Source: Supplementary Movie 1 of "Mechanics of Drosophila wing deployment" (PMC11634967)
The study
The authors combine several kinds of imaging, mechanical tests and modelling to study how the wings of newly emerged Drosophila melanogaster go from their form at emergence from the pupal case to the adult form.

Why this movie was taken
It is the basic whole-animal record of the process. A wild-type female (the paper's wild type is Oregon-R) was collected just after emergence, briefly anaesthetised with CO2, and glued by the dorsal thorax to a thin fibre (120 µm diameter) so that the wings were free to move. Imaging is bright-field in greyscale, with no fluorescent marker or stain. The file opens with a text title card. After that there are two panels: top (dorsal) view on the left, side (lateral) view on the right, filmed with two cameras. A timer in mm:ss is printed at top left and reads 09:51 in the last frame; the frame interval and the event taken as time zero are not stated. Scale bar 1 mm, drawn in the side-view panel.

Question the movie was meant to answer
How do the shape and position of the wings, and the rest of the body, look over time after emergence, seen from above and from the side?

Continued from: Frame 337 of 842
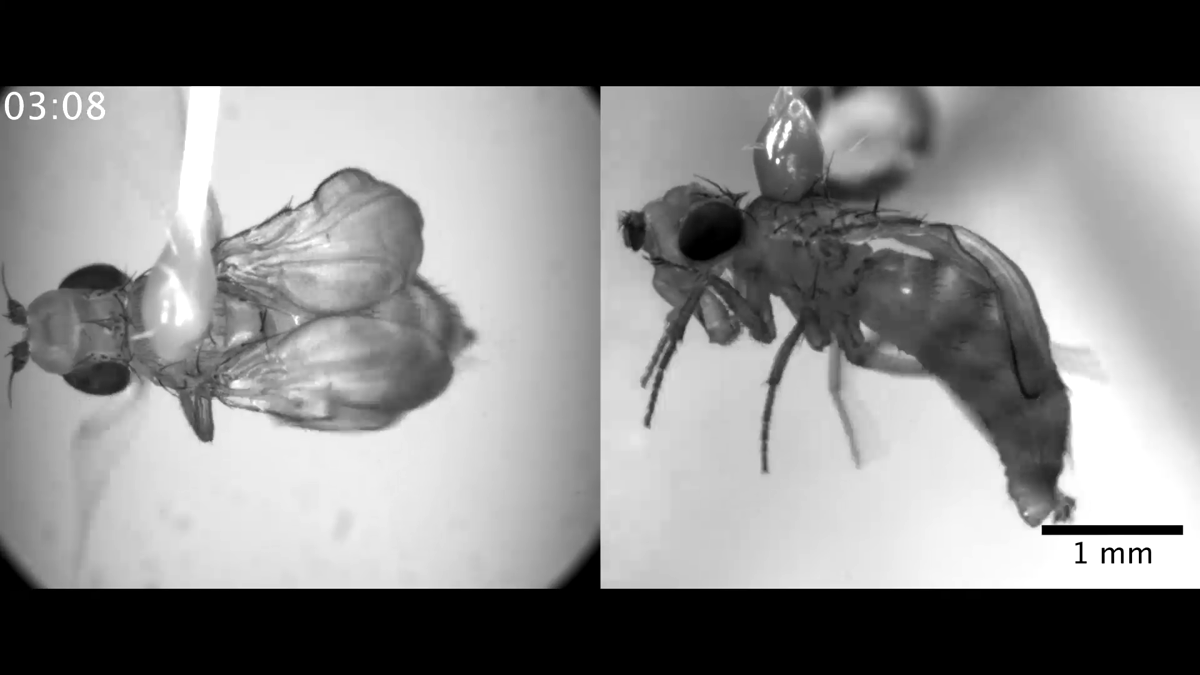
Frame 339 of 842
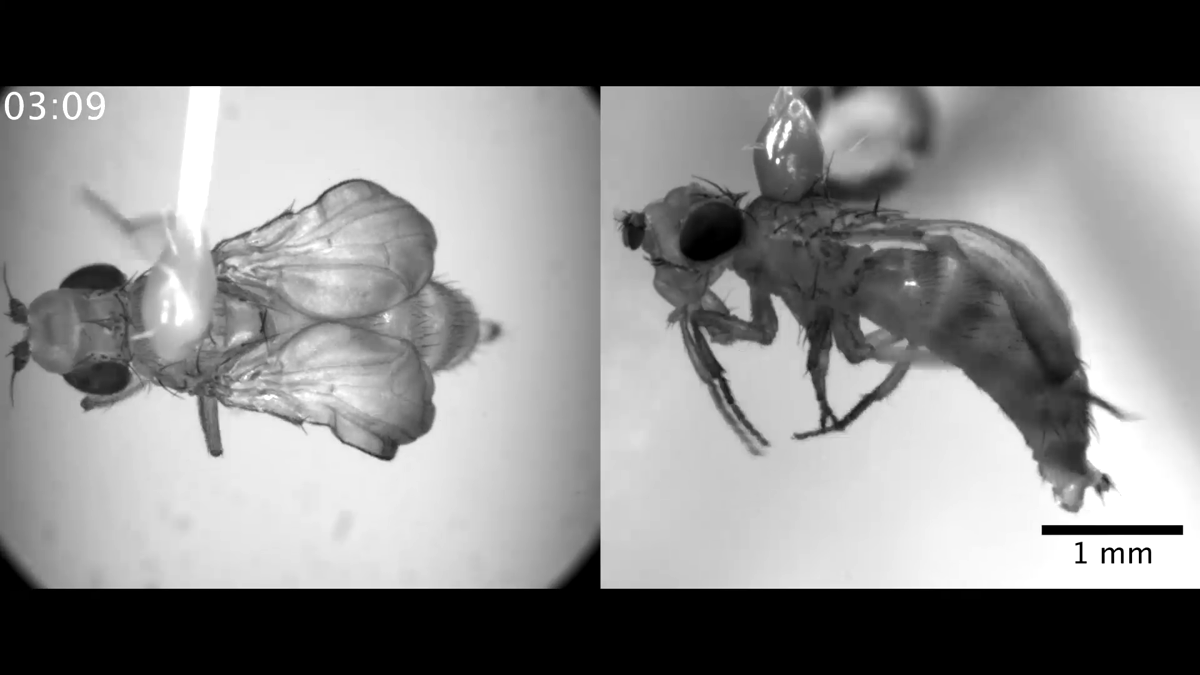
The fly mainly brings her wings back from a sweep in this second, with a little new blade opening. From above both wings swing outward, exposing more abdomen between them. The left wing moves most: its end comes level with the right wing's, and its leading margin shows a notched, turned-over corner near the tip, so a distal fold remains. Its inner tip, square and creased before the sweep at 03:06, is now broader and smoother, as though the stroke had freed part of the fold. Similar notches on both wings suggest that this part of the original packing resists longest.

Leg contact probably drove the movement. In the side view a hind leg reaches behind the abdomen close to the wing tip, and the left blade lifts off the flank and blurs. That view shows the sweep while the upper view shows the wing already back, so the two may not be simultaneous. The abdomen lifts slightly and stays long and slim, with wide pale gaps between bristle bands and the terminalia pushed out, which fits sustained pressurisation.

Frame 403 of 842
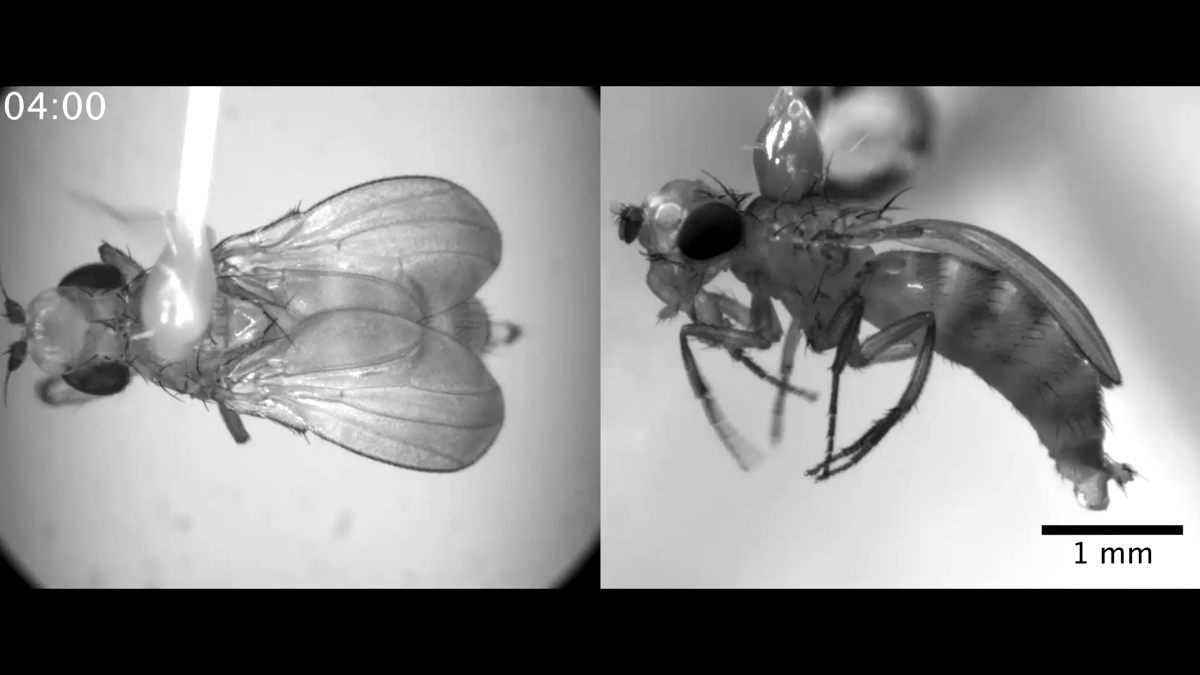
The fly's wings now lose their last obvious distal folds and take on their adult outline, probably because sustained pressure pushes out the remaining creases while her hind legs stroke the blades. The left wing's turned-over corner shrinks by 03:17 and its notch is gone by 03:27. At 03:36 the right wing is swept inward and its square tip is rounded by 03:38; at 03:38 to 03:40 a hind leg presses along the left wing, whose tip is rounded by 03:41. Longitudinal veins and a crossvein lie across smooth surfaces. From the side the blade reaches about 2 mm, roughly twice its packed length, so most lengthening is complete. The blades still curve along their length, and the trailing lobe appears domed beside its vein, so flattening is incomplete.

At 03:52 the left wing blurs and looks enlarged for a moment as a leg lifts it toward the camera; it settles back within 2 s.

The abdomen stays extended and the head stays domed. From about 03:44 small round bright patches appear beneath the frons and multiply by 04:00. They may be air reaching spaces under the soft cuticle, such as tracheal air sacs or swallowed bubbles, rather than new swelling.

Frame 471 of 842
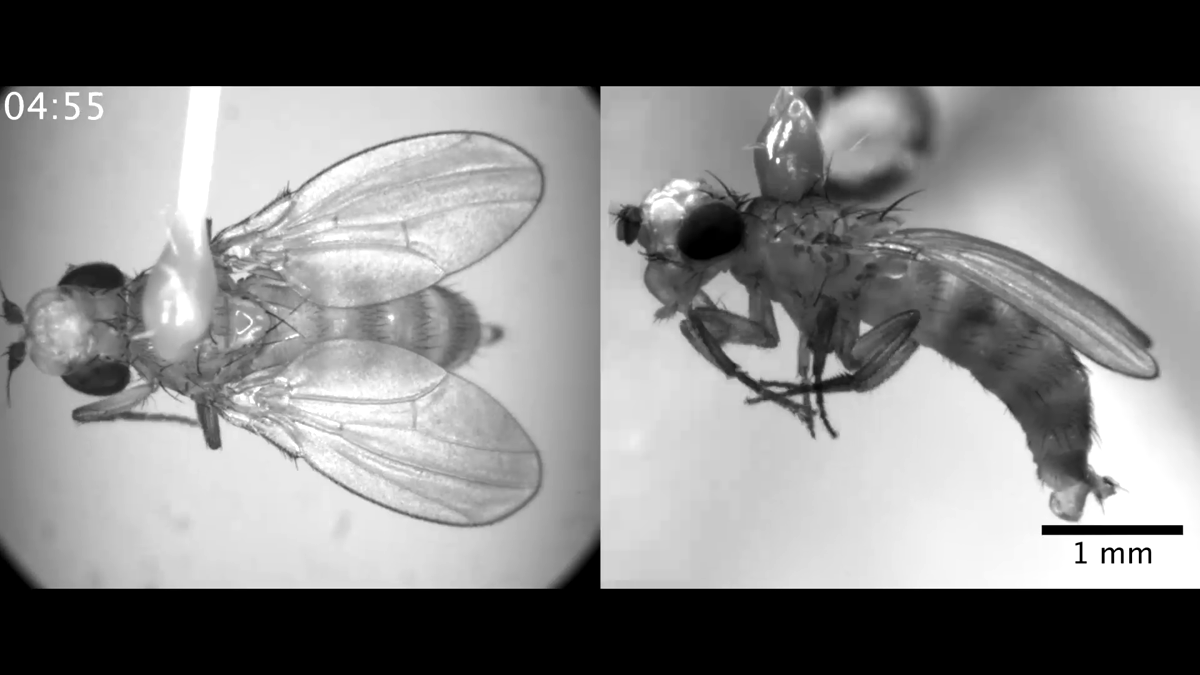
The fly's wings now change from curved shells draped over the abdomen into nearly straight, flatter blades, and much of the change comes in one step. At 04:24 they still arch down along her back; a hind leg sweeps past at 04:26 while the wings blur and are drawn together, and by 04:28 the distal half has straightened and the tip stands clear of the abdomen. Little further straightening follows after 04:47. From the side, hinge-to-tip distance rises from about 2.0 to 2.2 mm, mostly by losing curvature. Continued pressure probably smooths remaining cuticle wrinkles and evens the strain between the dorsal and ventral sheets; the downward arch may then flip flat when a leg flexes it, although the coincidence is only suggestive.

Hinge movement is superimposed: the wings overlap above the abdomen at 04:28, then swing apart to expose it by 04:47, with a hind leg beside the left wing at 04:37.

Her abdomen stays long and bent with the terminalia out, and the head stays domed, consistent with sustained pressure. The bright patches beneath the frons spread and merge. Air-filled sacs under transparent cuticle look white in another fly (PMC8285419), so air filling is the likelier reading, but swallowed air or cuticle reflections remain possible.

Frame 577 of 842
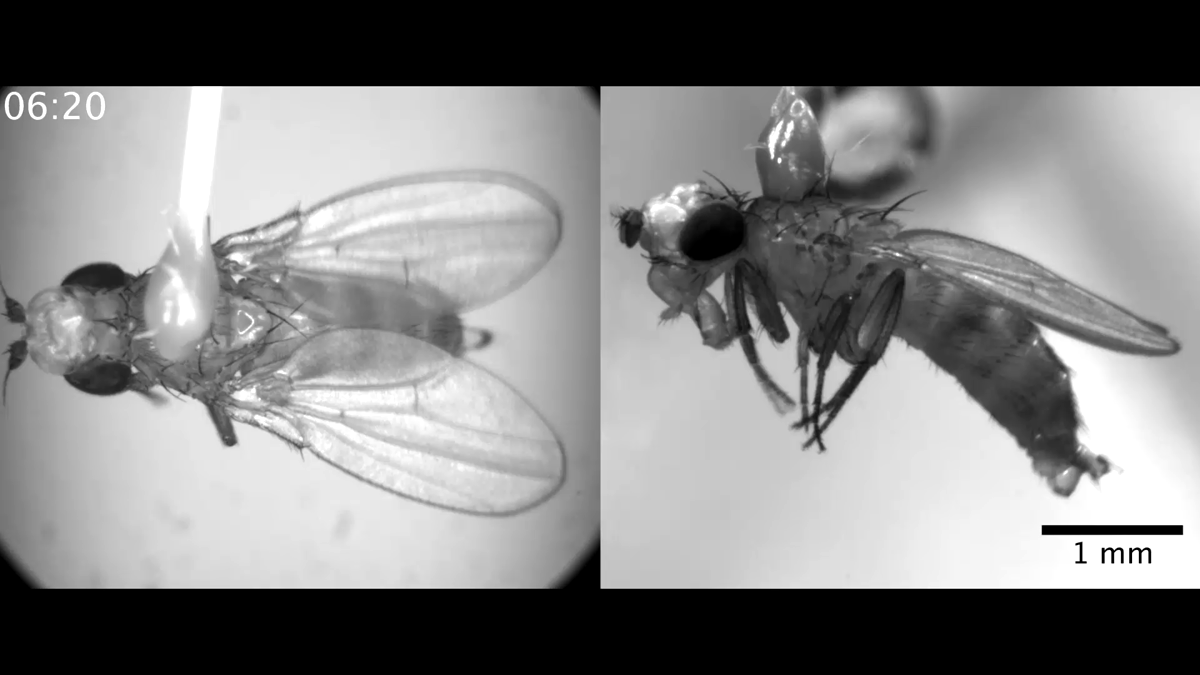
The fly's wings have almost finished enlarging, so she is now mainly flattening and repositioning them. From the side, hinge-to-tip distance rises only slightly, from about 2.1 to 2.2 mm. From 05:38 the drooping distal blade becomes gently wavy, and by 06:20 its tip has risen and lies straighter. Haemolymph pressure probably still evens out the two sheets, but hinge movement contributes: the wings edge slowly toward the midline, and in the last 2 s the right wing makes a quick swing inward. It is blurred by that motion at 06:20, so its paler, smoother look says nothing about the cuticle.

Her abdomen straightens gradually from 05:22, yet its base-to-tip distance falls by nearly a tenth, so it has shortened rather than simply lifted. This may be the first easing of the long squeeze; fluid passing into the wings or a change in muscle activity could also explain it. The head is still domed and the terminalia remain out, so pressurisation has not clearly ended. Her legs keep moving. Bonding of the wing sheets cannot be judged here.

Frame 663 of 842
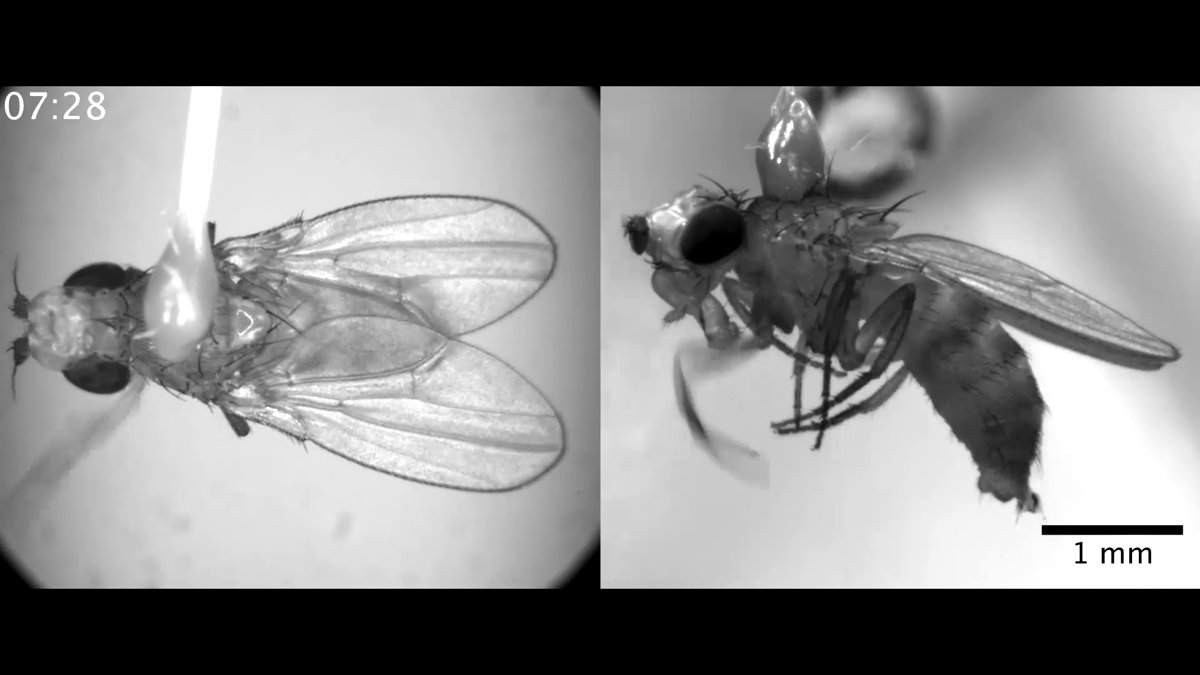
The fly's wings keep their area and roughly 2.2 mm reach, so fluid is no longer visibly enlarging them, and her body slowly relaxes from its stretched form. The abdomen is a little shorter than before, and the dome on the front of her head sinks slightly but still stands. In the authors' pressure recordings, collapse of the inflated ptilinum marks the sudden loss of pressure after deployment, so a dome that persists suggests much of the pressure is still held.

The translucent swelling among her terminalia is round at 06:20, shrinks by 07:04 and is nearly gone by 07:17, while the abdomen barely changes posture. Partly falling pressure could let this soft membrane collapse, but muscles could also retract it. Meanwhile her legs become quieter, with the hind legs hanging almost unchanged from 06:55 to 07:17 and the proboscis extended.

That calm ends at about 07:24: a foreleg sweeps before her head, and within 2 s the right wing swings inward at the hinge until the trailing lobes meet, toward the resting position. Only then, at 07:28, does the abdomen drop steeply with its bristle bands closer together, so the wing movement was not caused by that drop.

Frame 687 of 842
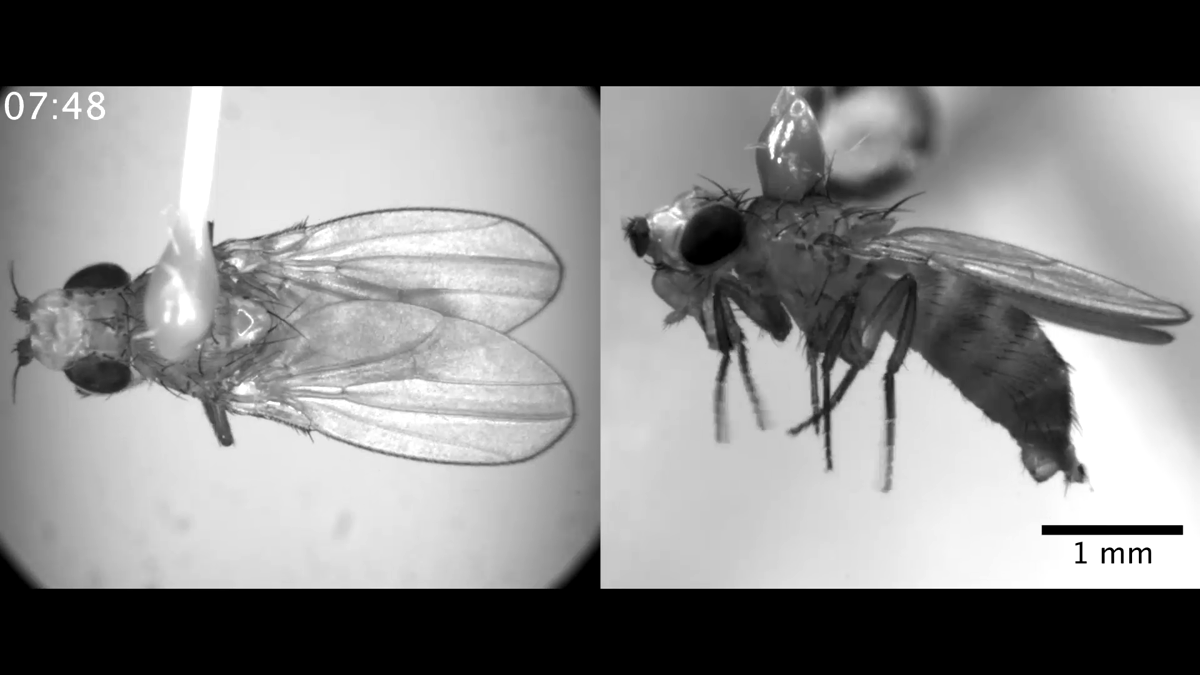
The fly is now mainly folding her finished wings toward the resting posture rather than enlarging them: their reach stays near 2.2 mm. They hold still until 07:41, then the right wing edges toward the midline by 07:43 and the left follows by 07:48, so their trailing lobes overlap widely over the abdomen. From the side, the left wing rises closer to horizontal and exposes the right wing's edge below it. Such a quick, stepwise change with no gain in area points to hinge movement, probably by thoracic muscles, although body contact may help.

Her abdomen springs back from its steep droop within 4 s. The soft swelling among her terminalia is visible again by 07:35, bulges most at about 07:38 to 07:41, then shrinks somewhat, so its earlier loss did not mark a final fall in pressure; pressure pulses or muscular extension and retraction fit better. At 07:43 the front of her head loses some height as the head tips, but from above it still forms a broad dome, so the ptilinum has not collapsed. Her legs still sweep intermittently, so the earlier calm was only a pause.

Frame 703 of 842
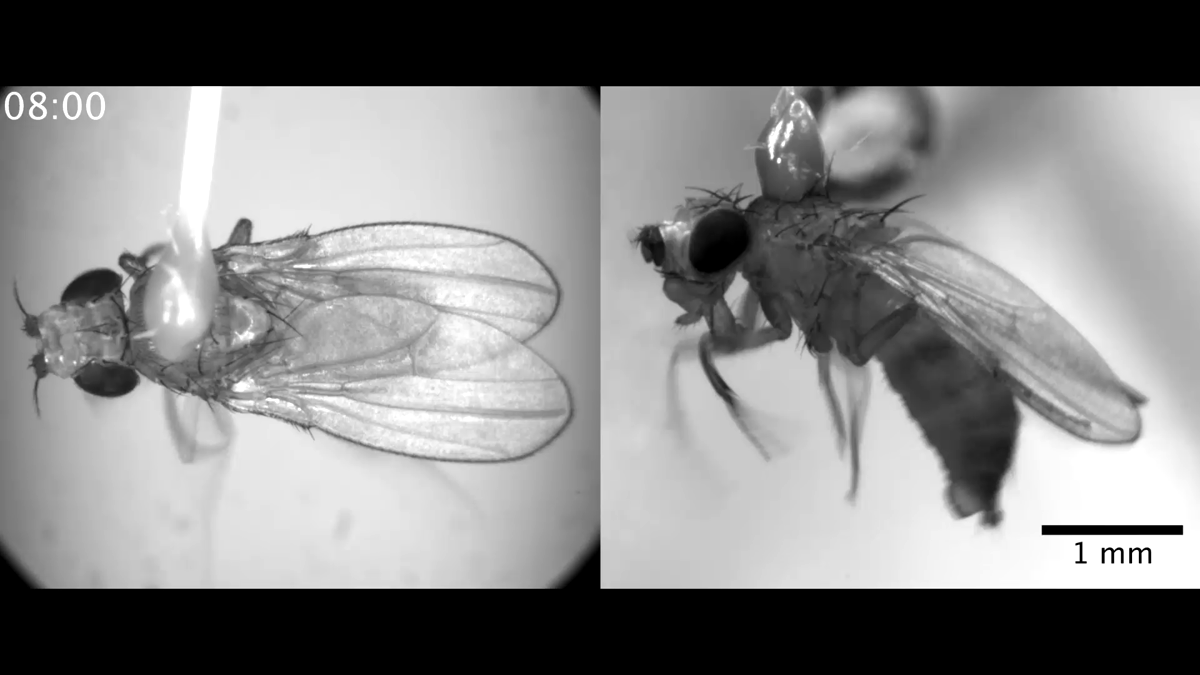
The front of the fly's head collapses and her abdomen shortens in this interval, probably because she now releases the pressure that deployed her wings. At 07:52 the frons is still domed. It sinks at 07:54, is crumpled by 07:56, and by 08:00 is shrunken and wrinkled between the eyes with the antennae drawn back. The head also tips, but loss of the smooth dome in both views is more than a tilt. The abdomen becomes shorter and deeper over the same seconds, and the terminalia draw in. In this study's recordings, ptilinum deflation and abdominal relaxation accompany a sudden pressure drop once the wings are deployed, and the near wing here keeps its reach of about 2.2 mm.

Her legs grow busier: several draw together under the body at 07:54 and the hind legs lie crossed beside the abdomen at 07:56, which suggests grooming. By 07:59 the wings overlap more from above. Within about a second, the side view shows the wing pitched down about 40 degrees with its broad face turned outward, as the abdomen droops. The blade stays smooth and keeps its outline, so this is hinge rotation rather than refolding, driven by thoracic muscles, abdomen or legs. From above, length hardly shortens, so the two views may not be simultaneous.

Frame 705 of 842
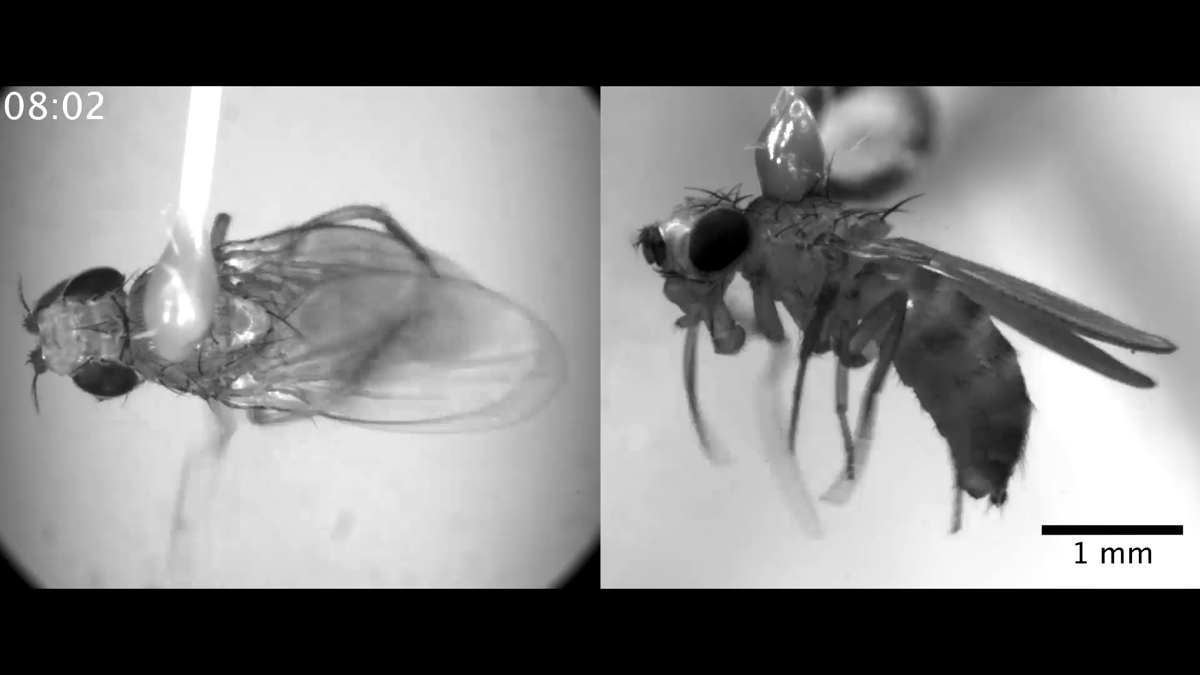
The fly now reverses the wing pitch of a moment ago. Within about a second, the side view shows the blades swinging up from roughly 40 to about 20 degrees below horizontal and turning nearly edge-on. Both keep their full reach, so this is again hinge rotation. Seen in profile they are almost straight, which supports their being largely flattened and stiff enough, with whatever fluid they still hold, to move as whole blades even after the front of the head has collapsed.

From above, the wings draw together over the abdomen and blur, while a hind leg arches around the outer margin of the right wing, its foot reaching the blade. Leg contact, probably grooming, may therefore be pushing that wing inward alongside any pull from thoracic muscles.

The abdomen lifts yet keeps its shorter, deeper form, and its pale terminal swelling is small. The frons also stays shrunken, with the antennae drawn back. Together these fit low internal pressure and relaxed abdominal muscles better than a passing change of posture.

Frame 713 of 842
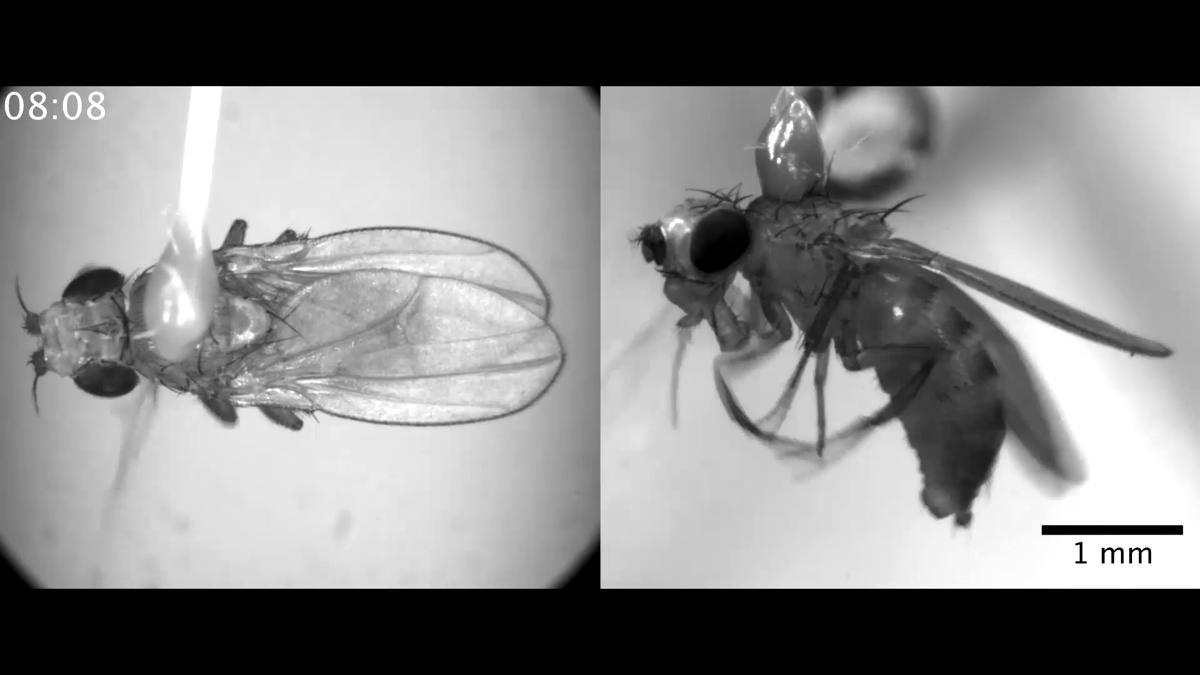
The fly now moves her two wings independently. Both stay nearly edge-on until 08:07, with her hind legs sweeping round them, but by 08:08 one wing, probably the right because it passes behind the abdomen, has dropped to over 50 degrees below horizontal. The other stays near 20 degrees. The dropped blade curves along her back and its tip blurs, so it is still moving and remains flexible, while both keep roughly their full reach. This is hinge rotation, with some bending, rather than refolding. A one-sided drop fits a leg pulling that wing down during grooming, or its own steering muscles, better than a change in blood pressure shared by both wings. From above, both wings still look level and sharp, so the views again may not match exactly.

Meanwhile the abdomen steepens and several legs draw together beneath her, probably to rub. The terminalia stay mostly drawn in, with only a small pale bulge, and the front of the head remains shrunken, so nothing shows that pressure has been raised again.

